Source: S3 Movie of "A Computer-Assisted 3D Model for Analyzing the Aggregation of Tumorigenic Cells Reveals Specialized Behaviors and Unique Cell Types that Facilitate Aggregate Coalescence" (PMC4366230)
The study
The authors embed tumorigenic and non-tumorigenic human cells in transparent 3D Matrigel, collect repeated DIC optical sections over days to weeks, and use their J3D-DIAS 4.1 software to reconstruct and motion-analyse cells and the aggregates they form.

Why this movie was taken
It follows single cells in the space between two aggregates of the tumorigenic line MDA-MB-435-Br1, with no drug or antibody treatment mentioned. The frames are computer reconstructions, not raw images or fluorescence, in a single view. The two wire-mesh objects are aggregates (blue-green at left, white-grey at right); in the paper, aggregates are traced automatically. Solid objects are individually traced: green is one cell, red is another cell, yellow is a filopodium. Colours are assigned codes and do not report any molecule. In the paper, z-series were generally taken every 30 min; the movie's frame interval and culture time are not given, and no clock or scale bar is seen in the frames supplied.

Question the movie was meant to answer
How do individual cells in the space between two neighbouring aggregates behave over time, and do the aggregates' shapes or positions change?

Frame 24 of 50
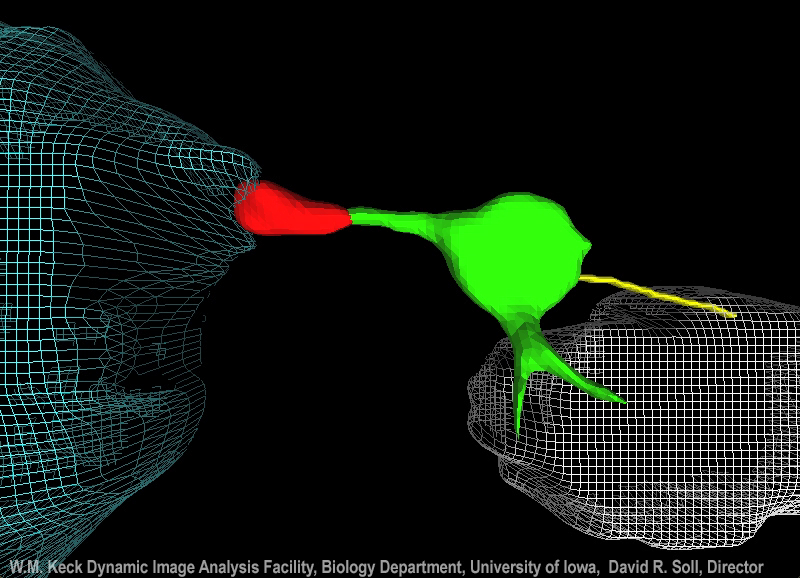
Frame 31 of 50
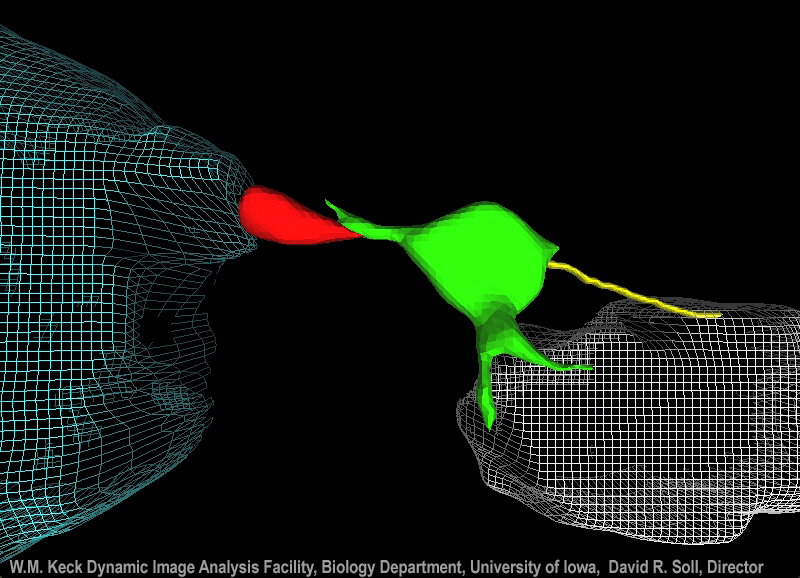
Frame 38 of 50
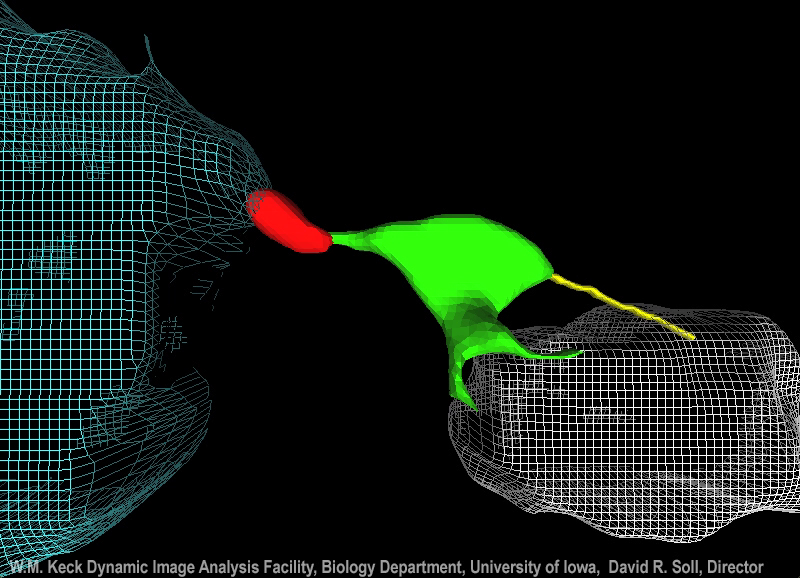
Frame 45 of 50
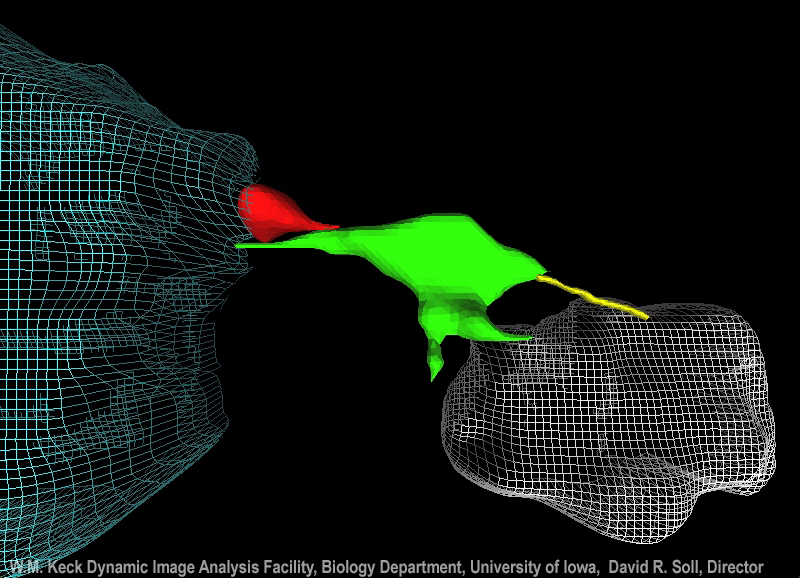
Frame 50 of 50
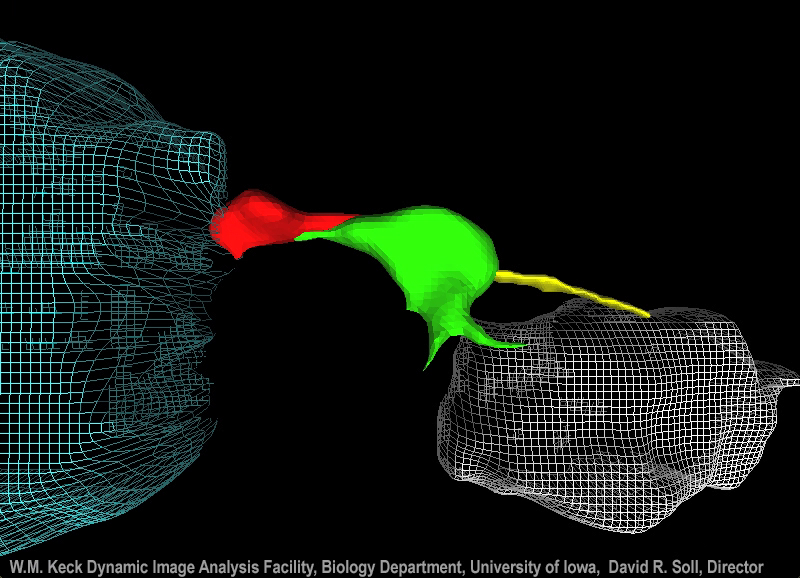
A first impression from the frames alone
The cells slide antiparallel past each other, repeatedly on the same sides, and alternate this with end-to-end contact. In frames 34, 36-37, 43 and 45-48 the first cell's process runs beneath the second cell, while the second cell's thin process runs above it, most clearly in frames 33-37, 43-47 and 50. In frames 38-41 the cells return to blunt end-to-end contact. In many cells, collision causes retraction (contact inhibition of locomotion). Here repeated contact is followed by extension along the partner. My inference is that the cells use each other as a track, a possible first step in bundling cells into a thicker cable, and that each overlap probes for the partner's home aggregate.

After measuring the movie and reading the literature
Bridging tumour cells extend alongside each other
In one pair of tumour cells linking two neighbouring clumps, the tips meet end to end, then overlap side by side in two spells separated by a return to tip contact; the paper already says the cells touched end to end and then extended along each other.

What cannot be tested comes first. The movie is one projection of hand-traced, smoothed surfaces, shows one cell pair, and no other movie shows a pair. Depth, membrane contact and repeatability are therefore open.

Two cells bridge two tumour aggregates: a large green cell on the small grey aggregate and a red cell emerging from the large blue one. The first reader saw them slide past each other, repeatedly and on the same sides, alternating with end-to-end contact.

The alternation is visible. The cells touch at frame 17, stay tip to tip until frame 27 (overlap at most 19 px) and part by 47 px at frame 28. They overlap by 35-77 px in frames 30-37, return to blunt contact in frames 38-41 (1-13 px), and overlap again in frames 42-50, up to 133 px (images). Changing the segmentation thresholds hardly alters this. That is two bouts and one return.

The sides are mostly, not always, the same: green lies below red in 14 of 17 overlap frames, above it in two, and in one red lies both above and below. Two bouts cannot establish a preference.

Both tips move. I first thought red was nearly still, but that came from a correlation hidden by drift. Within frames 30-50 overlap follows green process length closely (0.93) and the red tip moderately (0.39 raw, 0.62 detrended). The withdrawal at frames 38-41 is mostly red; the second overlap is mostly green. These measures share terms with overlap and describe, not explain.

Gaps separate the processes in frames 36 and 47-49. Withdrawal or separation also follows contact at frames 28, 38 and 49, so the contrast with contact inhibition fails. Use of the partner as a track is an untested cause. The green tip reaches the blue aggregate's outline in frames 45-47, but probing cannot be judged without depth.

The paper covers the core. Its facilitator and probe contacted end to end, 'extended along each other and then contracted'. For probe pairs it describes extension along the partner, wrapping and a contractile cable, so the cable inference is the authors' own model, although no cable forms here. The laboratory's melanoma paper reports cells extending along a cable. The supplements add nothing on the junction.

What remains is the return to end-to-end contact, seen once. It may be real fluctuation or missed thin tips, which the authors say were partly beyond their imaging. Raw DIC stacks with a second tracer and more pairs would decide. The finding is real in outline, already in the source paper, and adds little.

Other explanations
1. Passing at different depths. For: one view; gaps in frames 36, 47-49. Against: apposition in 34, 44, 46, 50; green in front of red in 33-34 and interlocked in 35; authors' 3D statement. About 25% for individual frames, 10% for the whole pattern.
2. Tracing: where the tracer splits a thin red-green junction varies with time. For: manual tracing and smoothing; distal filopodia beyond their imaging; large tip steps. Moving the junction alone shifts both tips the same way, leaving overlap unchanged, so it cannot by itself give overlap up to 133 px; a thin tip missed or seen can. About 30% as the main cause of the return to end-to-end contact.
3. Passive overlap as the two anchored cells are drawn together. For: green body edge advances. Against: in frames 30-50 overlap follows process length (0.93), not body position (-0.12), and drops to 1 px at frame 38 with the body no farther away. About 10%.
4. Loss of contact inhibition or the partner used as a guidance track. No collision statistics, no free-extension comparison; withdrawal also occurs. About 10%.
5. Probing the partner's home aggregate. For: green tip reaches the blue mesh silhouette in frames 45-47. Depth and contact unknown. Cannot tell.

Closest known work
Nearest: PMC4366230 (source, opened): same line, assay and behaviour - end-to-end contact, then extension along each other, wrapping, cable. Left as new: only the return to end-to-end contact between two overlap bouts, in one pair.
PMC5338862 (opened, passages): same laboratory, melanoma; facilitator-probe contact, cells extend 'out and along the cable', which contracts. No reversal in the passages read.
PMC6590889 (opened, passages): MDA-MB-231 cells move towards and along activated fibroblasts; the track is another cell type.
PMC5161303 (opened, passages): reversal, sticking, walk-past and chaining on stripes; repeated walk-pasts in the model with weak contact repolarisation. Whole migrating cells in 2D.
PMC3773336 (not opened; abstract): contact inhibition on micropatterns. Sliding of metastatic cells on fibre-like lines is recalled, but not found in checks: a lead only.

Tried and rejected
First script failed on a missing module. Rejected: a fixed passing side (3 of 17 overlap frames differ). Rejected on checking: my own reading that red barely moves; the recheck shows red supplies most of the withdrawal at frames 38-41. Other movies as controls: no cell pairs. Searches for sliding on fibre-like tracks returned no matching paper.

